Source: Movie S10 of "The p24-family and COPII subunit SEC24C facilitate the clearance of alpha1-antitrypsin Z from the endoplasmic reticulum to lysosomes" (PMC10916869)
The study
The authors ask how ATZ, the misfolding Z mutant of the secretory protein alpha-1-antitrypsin, is cleared from the endoplasmic reticulum (ER) in cultured mammalian cells, and test whether p24-family proteins and the COPII coat subunit SEC24C play a part in it.

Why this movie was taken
It belongs to a set of knockdown movies (control shRNA, shTMP21, shTMED9). This one shows a live NRK (normal rat kidney) cell expressing an shRNA against the p24-family member TMP21, together with ATZ tagged with Venus (ATZ-VEN, green). Lysosomes were marked beforehand by loading the cells with Alexa Fluor 568 dextran (magenta). Overlap of the two colours appears whitish. Cells were treated with bafilomycin A1, a vacuolar ATPase inhibitor used here so that ATZ reaching lysosomes can build up and be seen. Spinning disk confocal, 60x objective; single merged panel; clock in minutes, 0 to 720 min (12 h), 25 frames, so about 30 min per frame if evenly spaced. No scale bar is given.

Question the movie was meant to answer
In a cell expressing shRNA against TMP21, where is ATZ over 12 h of bafilomycin A1, and does its position relative to the dextran-marked lysosomes change?

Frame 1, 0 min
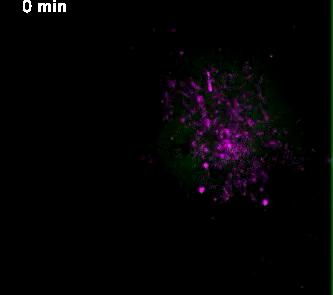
This NRK cell is making ATZ-VEN, a secretory protein that folds badly in the ER. Wild-type alpha-1-antitrypsin folds there, leaves in COPII carriers and is secreted through the Golgi. Much of the Z mutant is held back, and in other work it is cleared partly by the proteasome and, especially once it polymerises, by lysosomes, through ER-phagy and related routes. p24 proteins such as TMP21 cycle between ER and Golgi as cargo receptors, so depleting TMP21 tests whether they help deliver ATZ to lysosomes. Bafilomycin A1 blocks the proton pump, so lysosomal proteases lose their acidic environment and any ATZ that arrives should persist; Venus, which is dimmed by acid, should also stay fluorescent.

At the start, the cell holds little ATZ, seen as a faint haze through the cytoplasm that fits a dispersed ER pool, although no ER network is resolved. The dextran has filled many lysosomes, densest near the cell centre, probably gathered around the microtubule-organising centre, with a few large round ones toward the periphery. Some look elongated, which could be tubular lysosomes or movement during acquisition. No lysosome shows convincing ATZ, so this is a low baseline against which later delivery can be judged.

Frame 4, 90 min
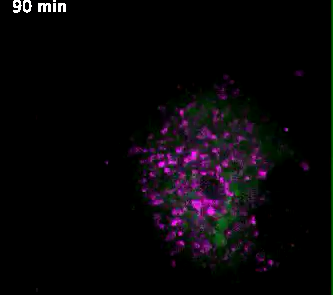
ATZ is building up outside the lysosomes, its total nearly tripling in 90 min. The dispersed haze is stronger than at the start, and by 60 min brighter patches form an arc beside a small dark area bordered by lysosomes. By 90 min some are rounded lumps that exclude dextran. Continued synthesis outpacing export and degradation would explain this, although the cell's visible area also grows, so a flatter cell or a better focal plane may contribute. The lumps could be swollen ER holding ATZ, as inclusions do in other cells, or cargo in the Golgi region; without an ER or Golgi marker the movie cannot separate these.

The lysosomes, tightly clustered at 30 min, have spread through the cell as separate, mostly rounded bodies. Bafilomycin probably contributes, since losing acidity often swells lysosomes and disturbs their fusion and traffic, but cell movement or a focus shift could also change how they look. Most still carry dextran without clear ATZ, and a few pale spots are too brief and small to count as delivery. This says little about TMP21 yet, because the control-shRNA cell also shows almost no ATZ in its lysosomes this early.

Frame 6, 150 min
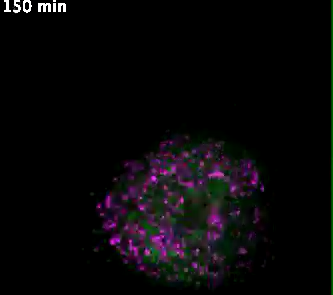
ATZ first concentrates further beside the small dark area, then disperses into many pools outside the lysosomes. At 120 min its brightest patches form a broad arc curving around that area, the strongest local concentration so far, which fits Golgi-region cargo or ER packed next to the nucleus. By 150 min the arc has gone and weaker patches fill gaps between lysosomes across the cell, while total ATZ hardly changes. This looks like redistribution rather than clearance, though at 30 min steps individual patches cannot be followed, and a focus change could bring different ones into view. The dark area seems too small for a whole nucleus, which is a large, sharp, ATZ-free oval in other NRK cells of this study; it may be the edge of a nucleus lying mostly out of the plane, or a gap among the organelles.

The cell has shifted and its outline is rounder and more compact, so migration or partial retraction probably explains much of the lysosomal rearrangement. Most lysosomes still carry dextran without obvious ATZ. Pale spots appear where the two signals meet, but they are small and do not persist recognisably, so they could be close neighbours or limited delivery. Sustained accumulation in lysosomes is still not evident.

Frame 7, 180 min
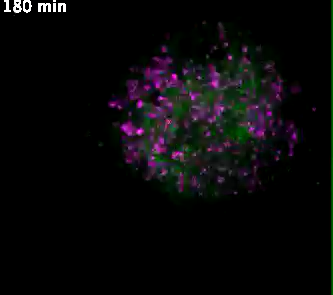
ATZ is still held mainly outside the lysosomes. Its dispersed pool runs through the middle of the cell, with denser patches on one flank and near the opposite edge, in gaps between dextran-filled bodies. That fits continued retention in the ER or early secretory pathway, with at most a small rise in total ATZ over this interval. Lysosomes remain scattered out to the periphery. The pale points are a little more common than before, and ATZ is slightly raised at some dextran bodies, but most still carry mainly dextran, so three hours of bafilomycin has not revealed obvious ATZ build-up inside them.

The whole cell has moved by about half its diameter while staying rounded. Without a visible leading edge or trailing tail, this could be migration, a loosely attached cell shifting, or stage drift. The dark central area is now less distinct and crossed by lysosomes, so the optical plane may have changed, making changes in individual patches unreliable.

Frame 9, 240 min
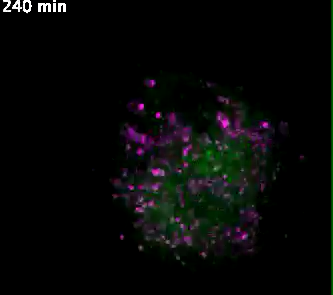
ATZ remains mostly outside the lysosomes, but it is beginning to coincide with them. Its dispersed pool has gathered into a broad mass in the cell body, with a few brighter knots at 240 min. Total ATZ is no higher than at 180 min, so this fits continued retention in the ER or a nearby early secretory compartment, now packed more closely as the cell changes shape.

Lysosomes have thinned out around the ATZ mass. The brightest lie toward the cell edge or border a dark zone at one pole, which was small at 180 min and has widened since. That zone has a faint ATZ rim and may be an off-centre nucleus, though a vacuole or thin cytoplasm is possible.

Pale points are clearly more frequent within the mass and along the edge opposite the dark zone. There, ATZ rises locally at dextran bodies instead of merely surrounding them, as early delivery to lysosomes would look. The lysosomes at the dark pole remain almost purely dextran-positive. Dimmer dextran makes overlap look paler, and ATZ-loaded ER pressed against a lysosome would look the same, so delivery is probable rather than shown.

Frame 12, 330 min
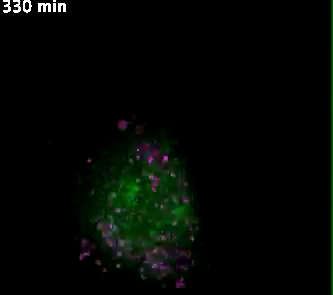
ATZ now fills the middle of a smaller cell as a more continuous mass, still largely apart from the lysosomes. The visible cell area shrinks by about a third, mainly between 240 and 300 min, and total ATZ falls by about a fifth while its density rises. Concentration of existing ATZ therefore explains the brighter mass without any burst of synthesis. Two denser patches stand on opposite flanks at 300 min and a similar pair at 330 min; they could be ER-derived stores or Golgi-region cargo, and cannot be followed as the same objects.

The dextran signal drops sharply, losing more than half its total between 270 and 300 min, and the remaining bright lysosomes group mainly at the two poles. A cell rounding up or a focus change that leaves many lysosomes out of the plane is the simplest cause, since cell area falls together with it; dextran dilution, bleaching or release could add to it.

Most dextran bodies still in view now carry more ATZ than their immediate surroundings, especially those within and beside the ATZ mass. Delivery to lysosomes is thus more likely than before, although haze in depth and weak dextran can exaggerate the mixing. The lysosomes at the pole where the dark zone lay stay mainly dextran-positive.

The dark polar zone persists at 270 min but is no longer distinct by 300 min, which weakens its reading as a nucleus; thin cytoplasm is at least as likely, although a nucleus could have left the optical plane.

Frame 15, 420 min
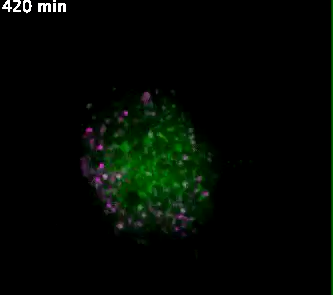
ATZ is accumulating again, mainly outside the lysosomes. Its total rises by about a third from 330 to 420 min while the visible cell area stays the same, so crowding does not explain it; synthesis is probably outpacing clearance, although focus may contribute. The central pool becomes brighter and more granular, with many small dense patches in the haze. The paired patches seen at 330 min give way to one dominant patch at 360 min and then to many, so they were not a lasting store.

Dextran-bright lysosomes now line one flank and the base of the cell, around the ATZ pool. Pale bodies are common from 360 min, and by 420 min about nine in ten dextran bodies hold more ATZ than their surroundings, roughly half of them strongly. Mixing this widespread is unlikely to be chance overlap with haze, so many lysosomes have probably received some ATZ. Lysosomes on the dextran-rich flank show the least. The amount is still small beside the pool outside.

A small dark gap in the ATZ at 390 and 420 min could be a vacuole; it seems too small for a nucleus. The cell shifts toward one side by 360 min, stays there at 390 min and moves back by 420 min, which favours drift or loose attachment over directed migration.

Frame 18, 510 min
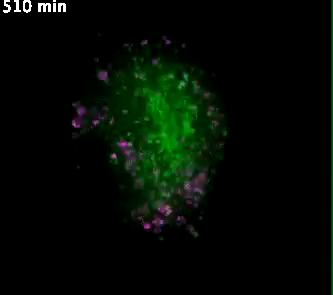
The cell is spreading and changing shape while ATZ keeps accumulating in its interior, largely apart from the main lysosome clusters. It lengthens by 450 min, becomes hollowed along one flank by 480 min, and by 510 min has broadened, with a lobe above the hollow carrying dextran-bright lysosomes. Drift alone cannot explain this; active protrusion and cytoskeletal remodelling are probably involved.

The ATZ mass moves away from the hollowed flank and becomes a bright, streaked band along the cell's long axis. This could be ER drawn out by the shape change, or a Golgi-region pool. Total ATZ rises by about a third from 420 to 510 min although the cell covers more area, so accumulation is continuing and crowding is not the reason.

Lysosomes cluster in the lobe, along the hollow and at the base. Most dextran bodies still hold more ATZ than their surroundings, with little change since 420 min; the mixing is strongest at the end away from the base, while the lobe keeps some mainly dextran-positive lysosomes. Delivery thus seems to hold steady while the pool outside grows. The small dark gap does not persist, leaving its identity open.

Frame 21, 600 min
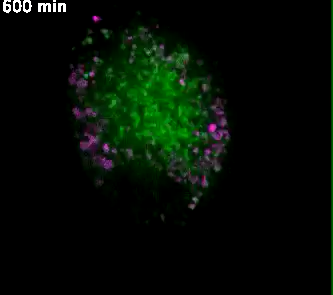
ATZ remains concentrated in the cell interior while lysosomes ring it. The streaked band broadens by 540-570 min into a rounder mass, which at 600 min breaks up into coarse patches and short curved pieces. This fits retained ATZ in ER spreading as the cell widens, perhaps with local swelling, though focus could affect the texture. The mass does not get brighter at its densest point, but total ATZ rises by about a quarter as the cell broadens, so accumulation continues.

Dextran-bright lysosomes now line both flanks, where a third or more still carry mainly dextran and ATZ is only modestly raised. Pale, ATZ-rich bodies dominate at the end opposite the dark zone, from 540 min onward. Some sit where the haze is thin, so overlap in depth explains them less easily. Taken across the cell, lysosomes with some local ATZ are the majority, although the ATZ they hold is a small share of the total.

The hollow shifts to the cell base, where by 600 min faint points outline its far side. It may therefore be an unlabelled region inside the cell, such as an off-centre nucleus, rather than the indented edge I described, which weakens my case for protrusion.

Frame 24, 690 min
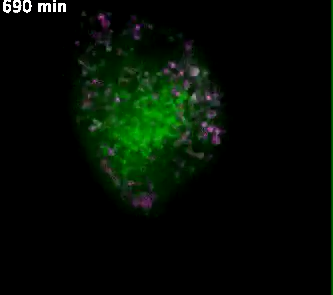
The cell still holds most of its ATZ outside the lysosomes. The coarse patches seen at 600 min draw together by 660 min into a denser central mass, which stays compact at 690 min while fainter ATZ haze extends toward the cell edge. Total ATZ is about the same at 690 as at 600 min, so the brighter centre reflects a retained pool being repacked as the cell tapers toward its base, though a Golgi-region contribution or focal shift remains possible.

The dark basal zone shrinks and fills with haze by 690 min, while another dark area appears near the opposite end. The nucleus may have moved or left the optical plane, but my basal nuclear assignment is now less secure.

Lysosomes surround the mass. Most are pale, including a large rounded one on one flank and some elongated ones at 690 min, and ATZ is raised at them above the local haze; the few that stay mainly dextran-positive lie mostly at the end away from the base. This supports ATZ delivery to many lysosomes, each in modest amount. A few round ATZ bodies at 660 min show little dextran and could be ER fragments or carriers. Even after 11.5 h of bafilomycin, wholesale transfer into lysosomes is not evident.

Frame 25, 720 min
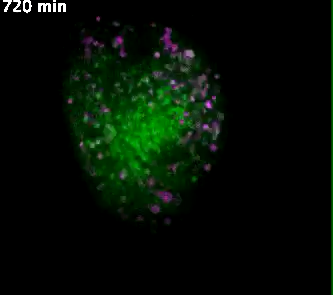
After 12 h of bafilomycin, the cell still holds most of its ATZ outside lysosomes, in a dense central mass that fits retained ER cargo, possibly with some in the Golgi region. The mass stays about as bright as at 690 min but looks more streaked, while the cell base broadens and its lysosomes spread apart. Repacking of the same pool is therefore more likely than a burst of synthesis or clearance.

ATZ has probably reached most lysosomes in view, in modest amounts. A large pale body, likely the one seen at 690 min, remains on one flank, and smaller ones are scattered around the mass. A large ATZ-rich body with weak dextran now sits on the opposite flank; it could be a lysosome filling with ATZ or a swollen ER fragment. About a fifth of the lysosomes still carry mainly dextran, chiefly at the two ends of the cell.

Over the movie, ATZ rises about sevenfold, chiefly outside lysosomes, while overlap begins near 4 h, is widespread by 7 h and then changes little. This cell therefore does not show a complete block of delivery. The control-shRNA cell ends with stronger ATZ in its lysosomes, which would fit partial impairment, but one cell of each cannot establish it.

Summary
This NRK cell makes ATZ-VEN, which misfolds and tends to stay in the ER. Such cargo can be cleared by proteasomes or lysosomes. Bafilomycin stops lysosomal acidification, so ATZ arriving there should persist and Venus should stay bright. TMP21 normally cycles between ER and Golgi, and the shRNA is meant to deplete it.

At 0 min ATZ is a faint haze and dextran-filled lysosomes cluster near the cell centre. By 90-180 min ATZ forms patches between dispersed lysosomes, with a bright arc at 120 min. By 330 min the cell has contracted in the imaged plane, packing its ATZ together, and much of the dextran signal has been lost. Total ATZ then climbs steadily from 330 to 600 min, probably because synthesis outpaces clearance. At 600 min the pool is coarse and ringed by lysosomes, and by 690-720 min it is a dense central mass. ATZ begins to rise locally at dextran bodies around 240 min, does so at most of them by 420 min, and then changes little. The cell repeatedly changes shape and position, so focus limits comparison of individual structures.

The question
Most ATZ stays outside dextran-marked lysosomes for 12 h, in a pool that fits ER, possibly with some Golgi. Its relation to lysosomes does change. At 0-120 min the signals are separate; by 240 min overlap appears at one end of the cell; by 420 min about nine in ten dextran bodies hold more ATZ than their surroundings; and at 720 min this persists, with about a fifth still mainly dextran. Delivery to many lysosomes is therefore probable, but the ATZ in them is a small share of the total.

The movie answers the question partly. Location is reasonably clear, but overlap in depth, strong image compression and changing focus leave the delivered amount uncertain. The companion control-shRNA cell shows a similar or slower onset but ends with roughly twice the local ATZ excess at its lysosomes, while the shTMED9 cell shows almost none throughout. Delivery in this shTMP21 cell thus looks present and perhaps partly reduced, not abolished. One cell of each, with unknown knockdown and display scaling, cannot settle TMP21's role; quantification across cells is needed.

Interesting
Lysosomes lose their central cluster and by 600 min lie mainly around the ATZ mass. Bafilomycin may alter their motor-driven positioning, or loaded ER may displace them. I am fairly sure of the rearrangement but not of its cause; lysosomes also ring the ATZ pool in the shTMED9 cell, so it is not special to this knockdown. Imaging bafilomycin-treated cells without ATZ, and ATZ cells without bafilomycin, would separate these.

ATZ-rich and mainly dextran-positive lysosomes coexist, at 600 min divided between the end opposite the dark zone and the flanks, and at 720 min with the dextran-dominated ones chiefly at the two ends. Perhaps lysosomes near ATZ-loaded ER receive more; in other cells ATZ polymers enter endolysosomes where ER-derived membranes dock and fuse with them (PMC12578312). My confidence is moderate, since depth overlap could mimic mixing. Volumetric tracking with LAMP1 and an ER-phagy receptor would test it.

At 720 min a large ATZ-rich body with weak dextran sits beside the mass. It could be an ER fragment, an autophagosome whose fusion bafilomycin has blocked (as the drug does in other cells, PMC4428688), or a lysosome with diluted dextran. My confidence in any identity is low. Markers for ER, LC3 and LAMP1, followed by correlative electron microscopy, would distinguish them.

